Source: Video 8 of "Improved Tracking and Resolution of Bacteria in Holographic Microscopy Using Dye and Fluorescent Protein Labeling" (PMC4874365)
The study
The authors built a high-resolution off-axis digital holographic microscope (Mach-Zehnder, 100x objectives, NA 0.7) and tested dyes and a fluorescent protein as labels for imaging bacteria and microalgae. Each hologram can be reconstructed numerically as an amplitude or a phase image at a chosen depth.

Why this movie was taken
It shows live Bacillus subtilis (rods about 5 µm long with multiple flagella) incubated with the porphyrin dye ZnTPP (30 µM, 1 h), washed and placed in motility medium at room temperature. It is the phase version; a companion movie shows amplitude. Grey level reports optical phase shift, which depends on cell thickness and refractive index difference from the medium; it is not fluorescence. In the related still figure the phase range is -pi to +pi. Illumination for this dye was 488 nm. Single panel, 100 frames; no clock or scale bar is visible in the two frames seen. The frame interval and reconstruction depth are not stated for this movie.

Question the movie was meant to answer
How do dye-labelled cells look in phase, and what, if any, movement do they show?

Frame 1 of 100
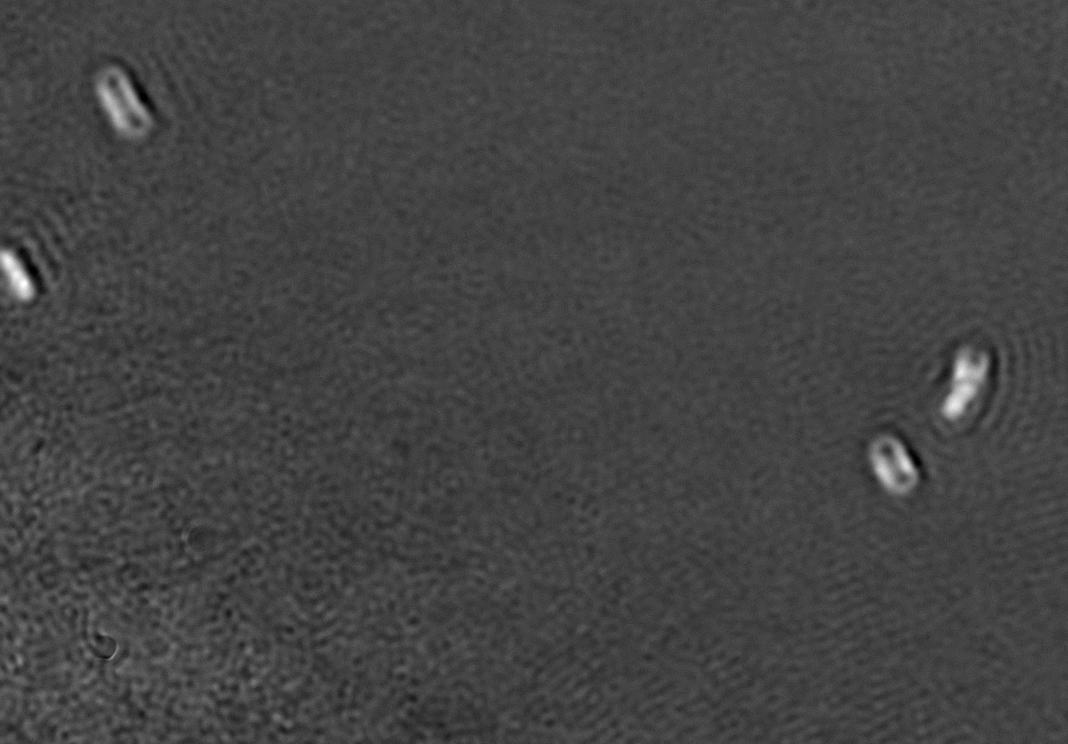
Bacillus subtilis swims by rotating several helical flagella that bundle behind the rod. Each is turned by a membrane motor powered by ion flow, and in other work a change in motor rotation loosens the bundle and reorients the cell. Filaments about 20 nm thick are not resolved here, so swimming has to be inferred from displacement of the cell body. The cells delay light because their protein-rich cytoplasm and thick peptidoglycan wall have a higher refractive index than the medium. ZnTPP, a hydrophobic porphyrin, probably partitions into the membrane or envelope and could alter that delay. The experiment asks how labelled cells look in phase and whether they still move.

Four well-separated rods stand out from the medium, their shape apparently preserved after labelling. Two have a bright rim around a darker core, which would fit dye in the envelope, but defocus or phase wrapping could produce the same pattern. The rod cut off by the field edge is more uniformly bright. The fourth is uneven, notched at one end and narrower at the other; it may be tilted in depth, dividing, or overlapping another cell. Three rods lie roughly parallel, which might reflect flow or surface attachment. A single frame cannot show whether any cell is swimming, drifting or stuck.

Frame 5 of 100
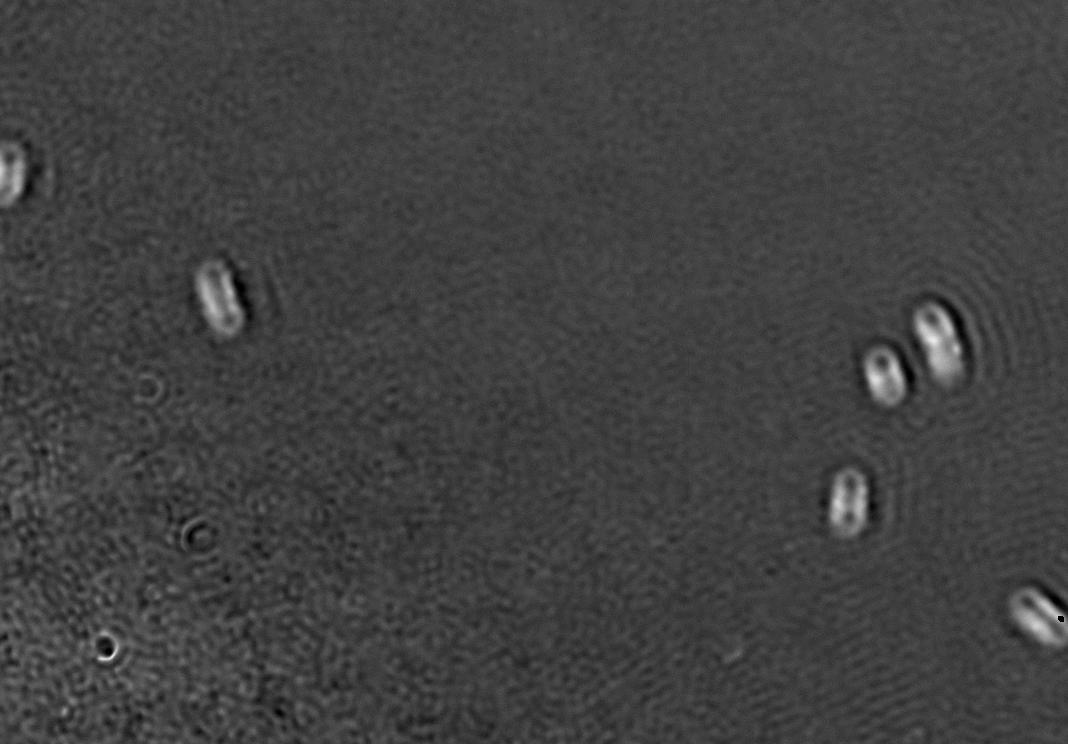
The labelled bacteria are moving, and the pattern points to flagellar swimming rather than drift. The rod at upper left travels about three body lengths down and inward, roughly along its long axis, while a rod entering from below advances about one body length per frame in nearly the opposite direction. Bulk flow would carry neighbours together, and Brownian motion would rarely give such steady, axial steps. Flow or attachment therefore no longer explains the parallel rods seen earlier. Motors and ion gradient probably still work after ZnTPP loading, although without an unlabelled control any slowing is unknown.

The short rod on the right moves about one and a half of its own lengths and wobbles, perhaps from counter-rotation against its bundle. Its uneven neighbour moves less but pivots steadily, becoming a smoother, round-ended rod. That favours tilt in depth over division; a loosened bundle could cause the turn. Rims and cores change within single cells, so they are unreliable evidence of where dye sits.

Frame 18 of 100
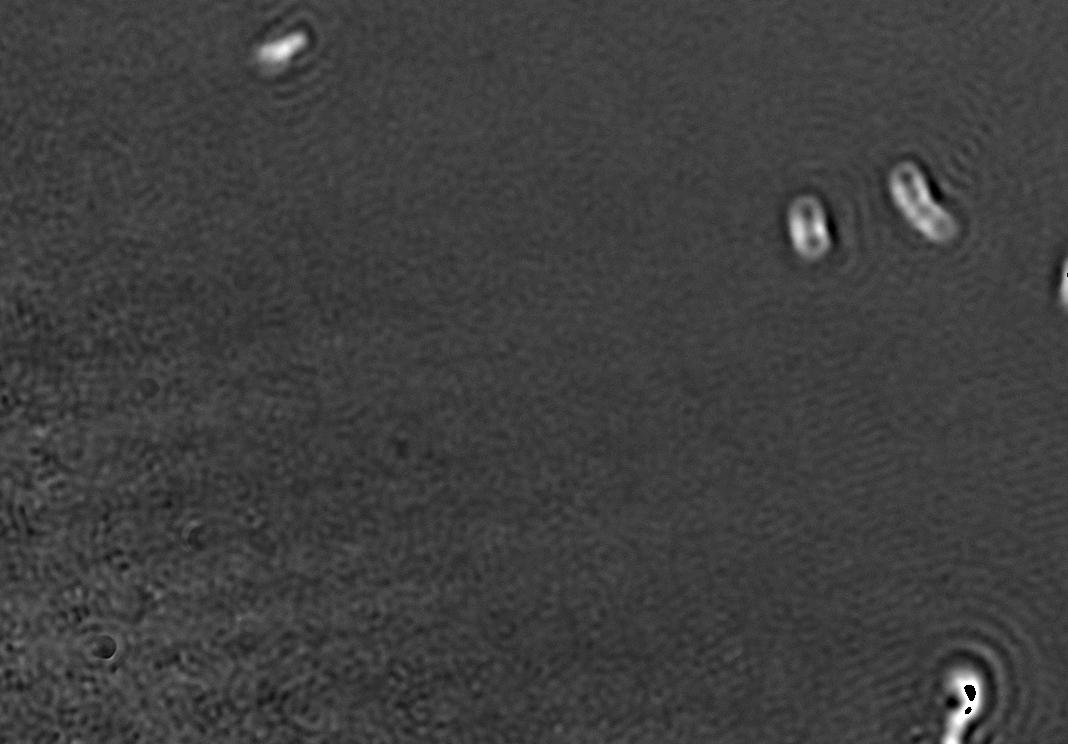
The labelled cells keep swimming and now steer independently, so flagellar propulsion persists. One rod passes the close pair and leaves at the top, while the left-hand rod curves away to the lower left, covering six to seven lengths. Another swims inward from the lower right, slows, swings to a new heading and leaves to the right, as a loosened and re-formed bundle could produce, though the flagella are unseen.

Near the top, a rod shrinks to a compact bright spot, then lengthens again almost in place. It probably turned end-on, sending light through more cytoplasm. The intensely bright newcomer below is only partly in view and its phase appears wrapped; the matching amplitude movie, whose field reaches lower, already shows it whole as a long, curved cell.

The close pair nearly touch, then separate, so they are not firmly stuck together. Both move slowly upward, so weak swimming or local drift could explain it. The uneven rod now shows a persistent mid-length kink, reopening division, or two joined daughters, which I had disfavoured.

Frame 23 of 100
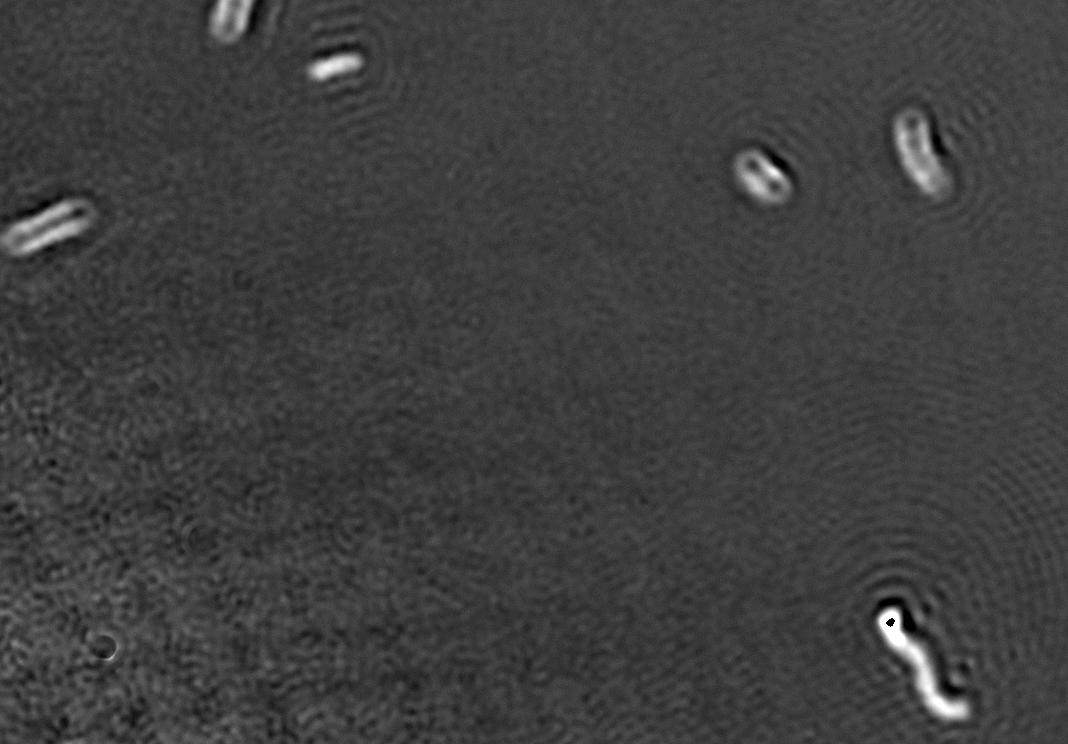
A long, curved swimmer now comes fully into view from below. It is about three times as long as the short rod and advances slowly, less than its own length. Its body goes from hook to arc to S-shape, probably a rigid helical form rolling as flagella push it, or flexible joints between unseparated daughters. In other work, autolysin activity releases separated, motile *B. subtilis* cells, and low activity goes with chains (PMC13277317), but no septa are resolved here. The dark spot at its leading end is probably wrapped phase rather than an internal structure.

Two ordinary rods enter at the left and top; the left one advances about half a length per frame, so brisk swimming continues. The short rod veers left and pivots sharply while its neighbour moves up, making shared drift a less complete explanation. That neighbour's kink softens into a smooth curve, so division is again less certain.

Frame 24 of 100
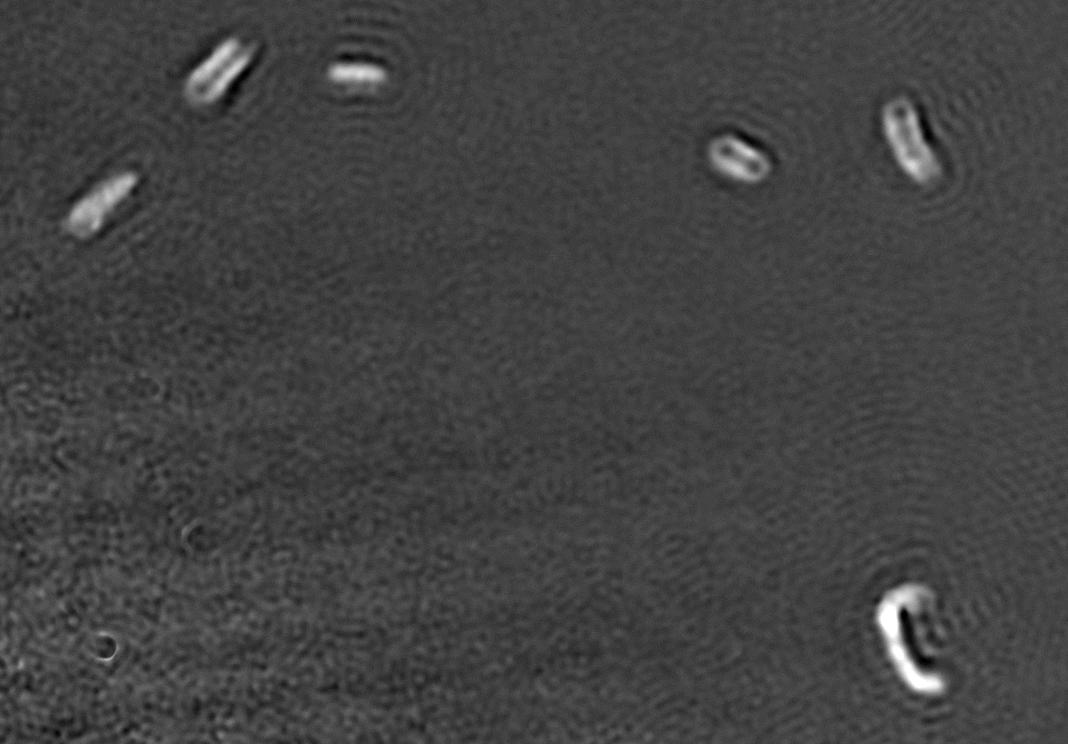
Flagellar thrust continues to drive the two left-hand rods, now on nearly opposite courses. The left rod advances about half a length up and inward, while its neighbour enters fully from the top and moves down and left. Close neighbours moving oppositely cannot share one local current. Both also change heading; the left rod loses its paired bright edges and tapers at its leading end, probably because it is tilting through depth rather than changing shape.

The long swimmer switches from S to C as it edges upward. A rigid helical body would project this way after about a quarter-turn, so counter-rotation against its flagella fits well, though bending between joined daughters remains possible. Its dark end spot vanishes, supporting phase wrapping.

The short rod pivots again, but it, its neighbour and the long swimmer all shift up and left by modest amounts. That partly revives local drift on this side, added to individual turning.

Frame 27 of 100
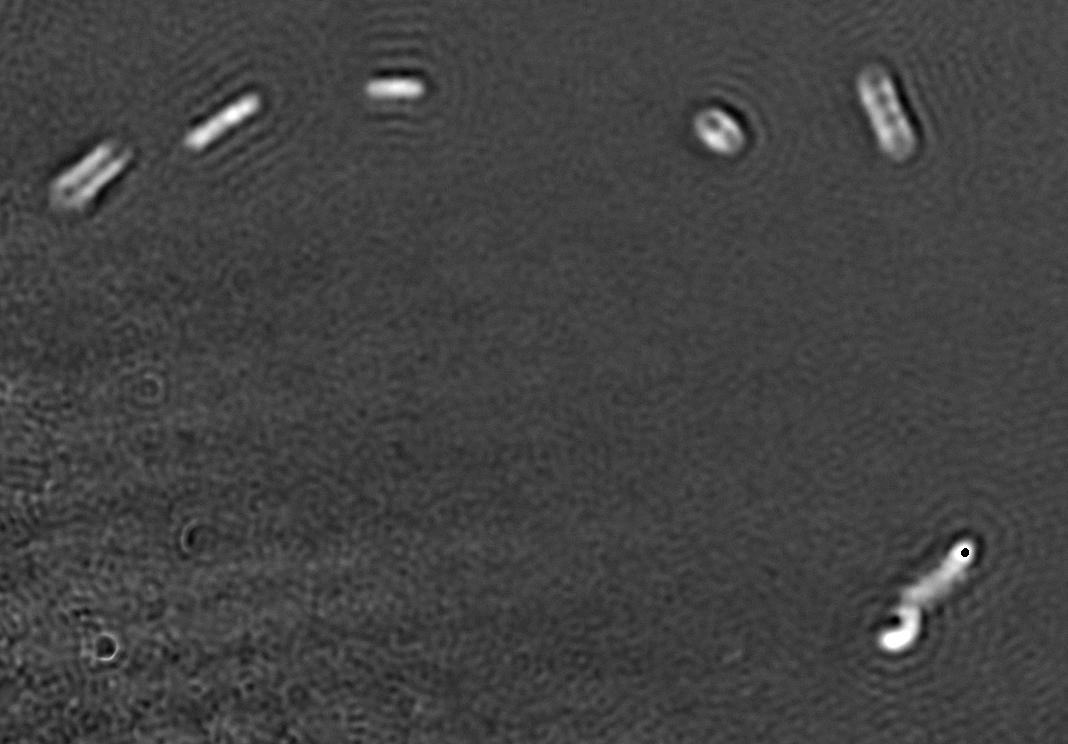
Two flagellated rods on the left swim straight past each other, each moving along its own axis for nearly two body lengths. Midway they lie almost side by side, yet neither visibly deflects. They probably pass at different depths: the one heading inward is now narrow and evenly bright, while the one heading outward keeps its paired edges. The inward rod's earlier taper has disappeared, supporting tilt through depth. Frame 25 exactly repeats frame 24, so their two jumps are two equal steps and both cells swim at steady speed.

The long swimmer advances up and rightward as its C opens into a chevron, then a straight arm with a hooked tail. The dark spot switches from trailing to leading end, as wrapping on alternately tilted ends would produce. Rolling still fits, but the straight arm and sharp mid-body bend strengthen the case for joined daughters.

The short rod foreshortens, while it and its neighbour shift almost equally up and left, so local drift suits this pair, but not the long swimmer.

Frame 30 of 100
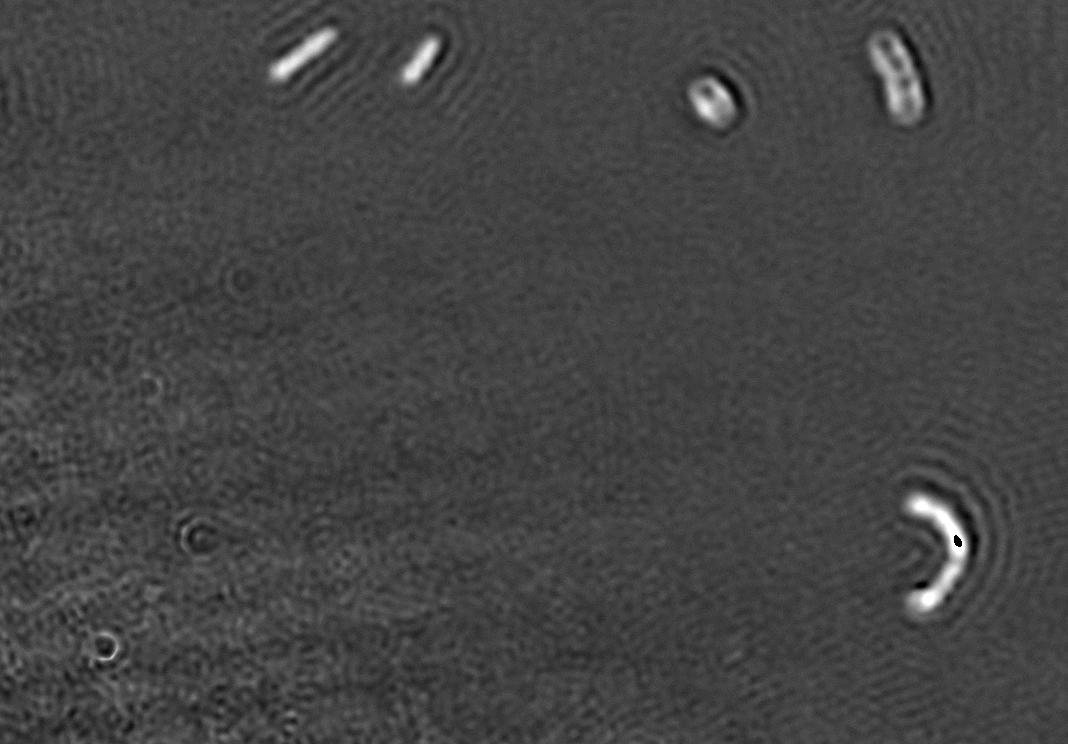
Flagellar propulsion carries the inward-moving left rod another body length or so up and rightward, while its former passing partner swims out of view to the lower left. The inward rod's long axis swings steeper and then shallower around a nearly straight path. That is probably a wobble, as the body counter-rotates against an off-axis bundle, rather than a change of course. The smaller rod beside it instead turns steadily from horizontal to steep while advancing less than a length, suggesting true reorientation.

The long swimmer edges upward as its hooked form relaxes through a shallow S into a smooth C. This return to a C supports a rolling helical body and weakens my case for a sharp hinge, although joined daughters remain possible. Its dark spot moves to mid-body, so phase wrapping is not confined to alternately tilted ends.

The short rod and its neighbour rise similarly but separate slightly sideways; shared drift plus weak individual motion fits best. The neighbour's mid-length kink reappears, leaving division unresolved.

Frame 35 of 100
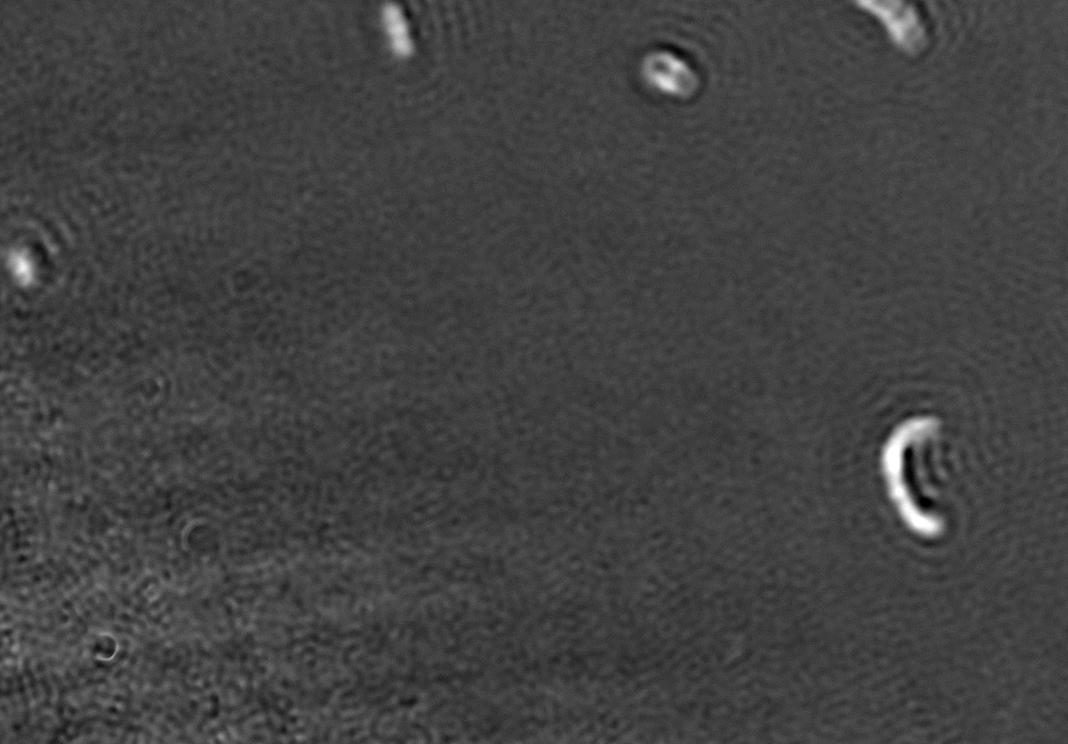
The long swimmer keeps rolling as it moves upward by roughly half its end-to-end span. Its C becomes a hook, then an S, and finally a C facing the opposite way. A rigid helical body would show this reversed C after a half-turn, so counter-rotation against its flagella now fits better than random bending at daughter-cell joints. The two could coexist, and the frames do not exclude extra turns between them.

The inward-moving left rod swims out at the top, while a compact newcomer, perhaps tilted in depth, enters at the left and travels mainly downward. The smaller rod, the short rod and its neighbour all move upward, the first two also leftward, and all turn counterclockwise. Their shared turning makes my reading of the smaller rod as actively reorienting less secure. Local shear could contribute, as could the surface-induced circling known from other flagellated bacteria, but neither flow nor a nearby surface is directly visible. The neighbour bends further as it leaves, without revealing a septum.

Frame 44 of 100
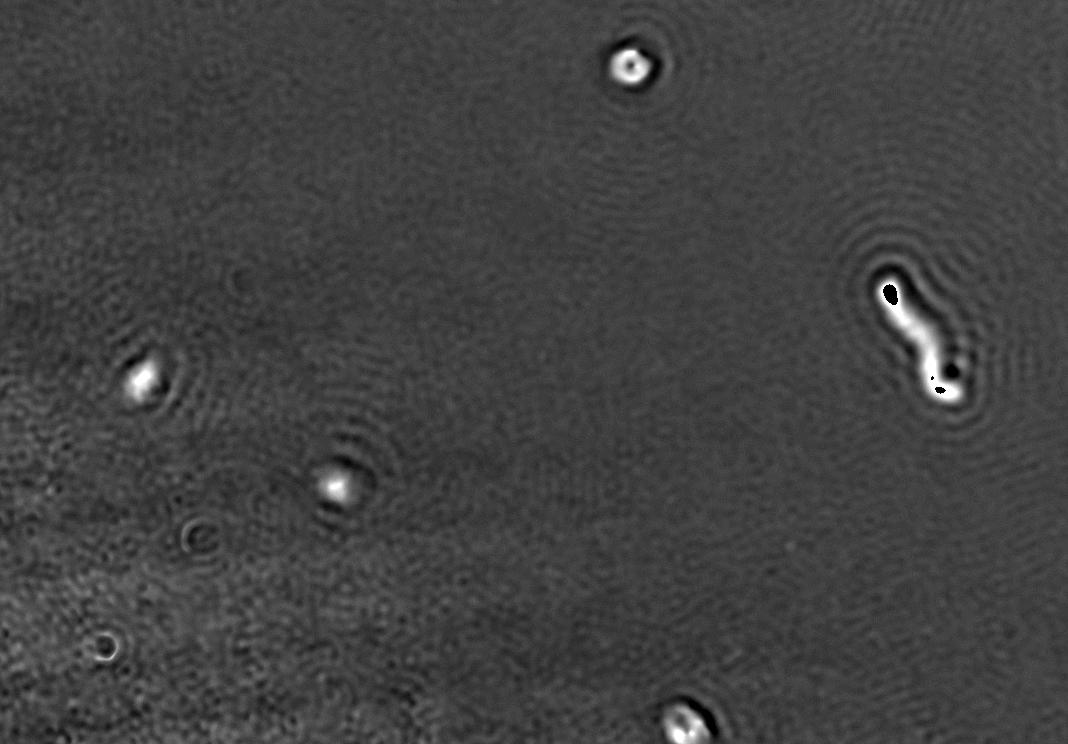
The long swimmer keeps rolling while its flagella push it upward by about its own end-to-end span. Its C unfolds into an S, then a hook, reverses by frame 41, and becomes an S again. Some frames exactly repeat the one before; counting only distinct images, the last two half-turns took three and then five, if no turns were missed. That supports a rigid helical body counter-rotating, though not at a perfectly even pace. Its long axis also swings to the opposite slant, so the cell probably wobbles; joined daughters remain possible.

Two left-hand swimmers take diverging courses: one entering from the top moves down and left, while the compact cell curves inward over several lengths. The latter stays compact throughout, so a short or defocused cell now fits better than my tilt reading. A rod entering from below swings sharply, then lingers at the edge and rounds up, as a loosened bundle could cause. The short rod becomes a persistent ring, probably end-on, and drifts only slightly left, so weak propulsion or motion in depth is possible.

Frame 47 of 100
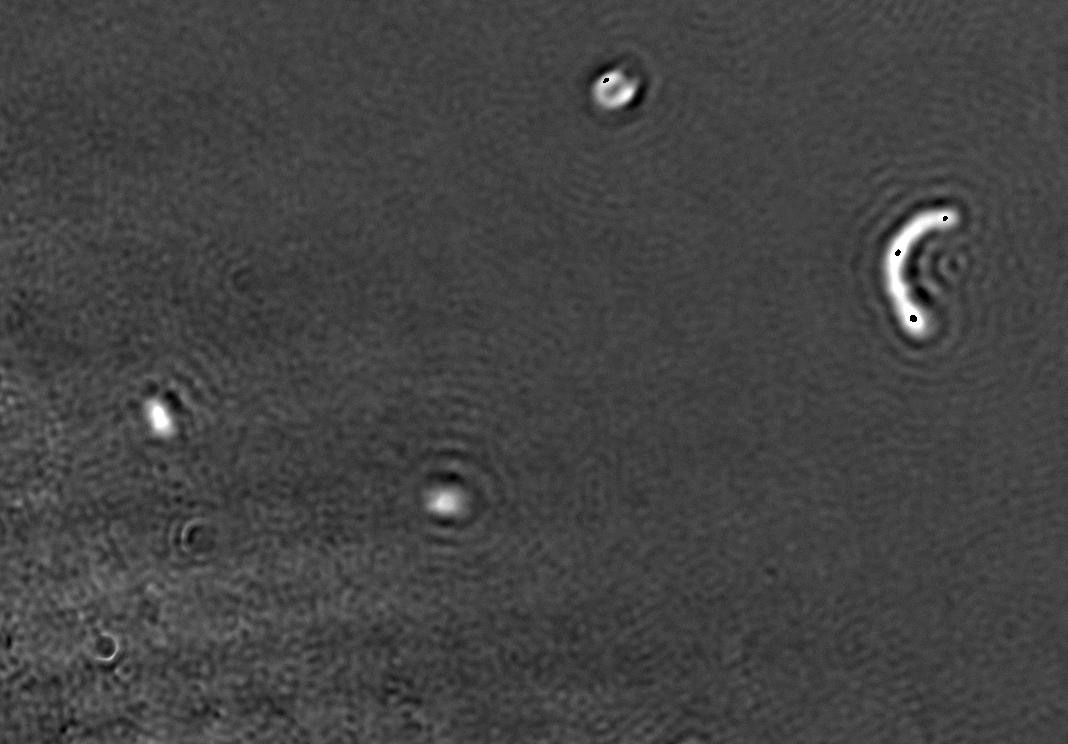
The long swimmer keeps counter-rotating against its flagella as they push it upward by about half of its end-to-end span. Its S turns into a hooked C by the next frame, then a smooth, wide C by frame 47. An S giving way to a C within two distinct images fits the quarter-turn expected from the earlier pace, again favouring a rigid helical body, although joined daughters are not excluded.

The two left-hand swimmers behave differently. The inner one runs almost straight inward for at least two of its blurred lengths, probably out of the focal plane. The outer one first edges upward, then swings its axis and moves down and inward, covering more ground after the turn; a loosened and re-formed bundle could do this. The rod at the lower edge slips out of view.

The short rod stays ring-like, so still probably near end-on, but its ring becomes uneven as it moves down and left. Because the long swimmer rises meanwhile, one shared current cannot explain both; weak propulsion or local flow could move the short rod.

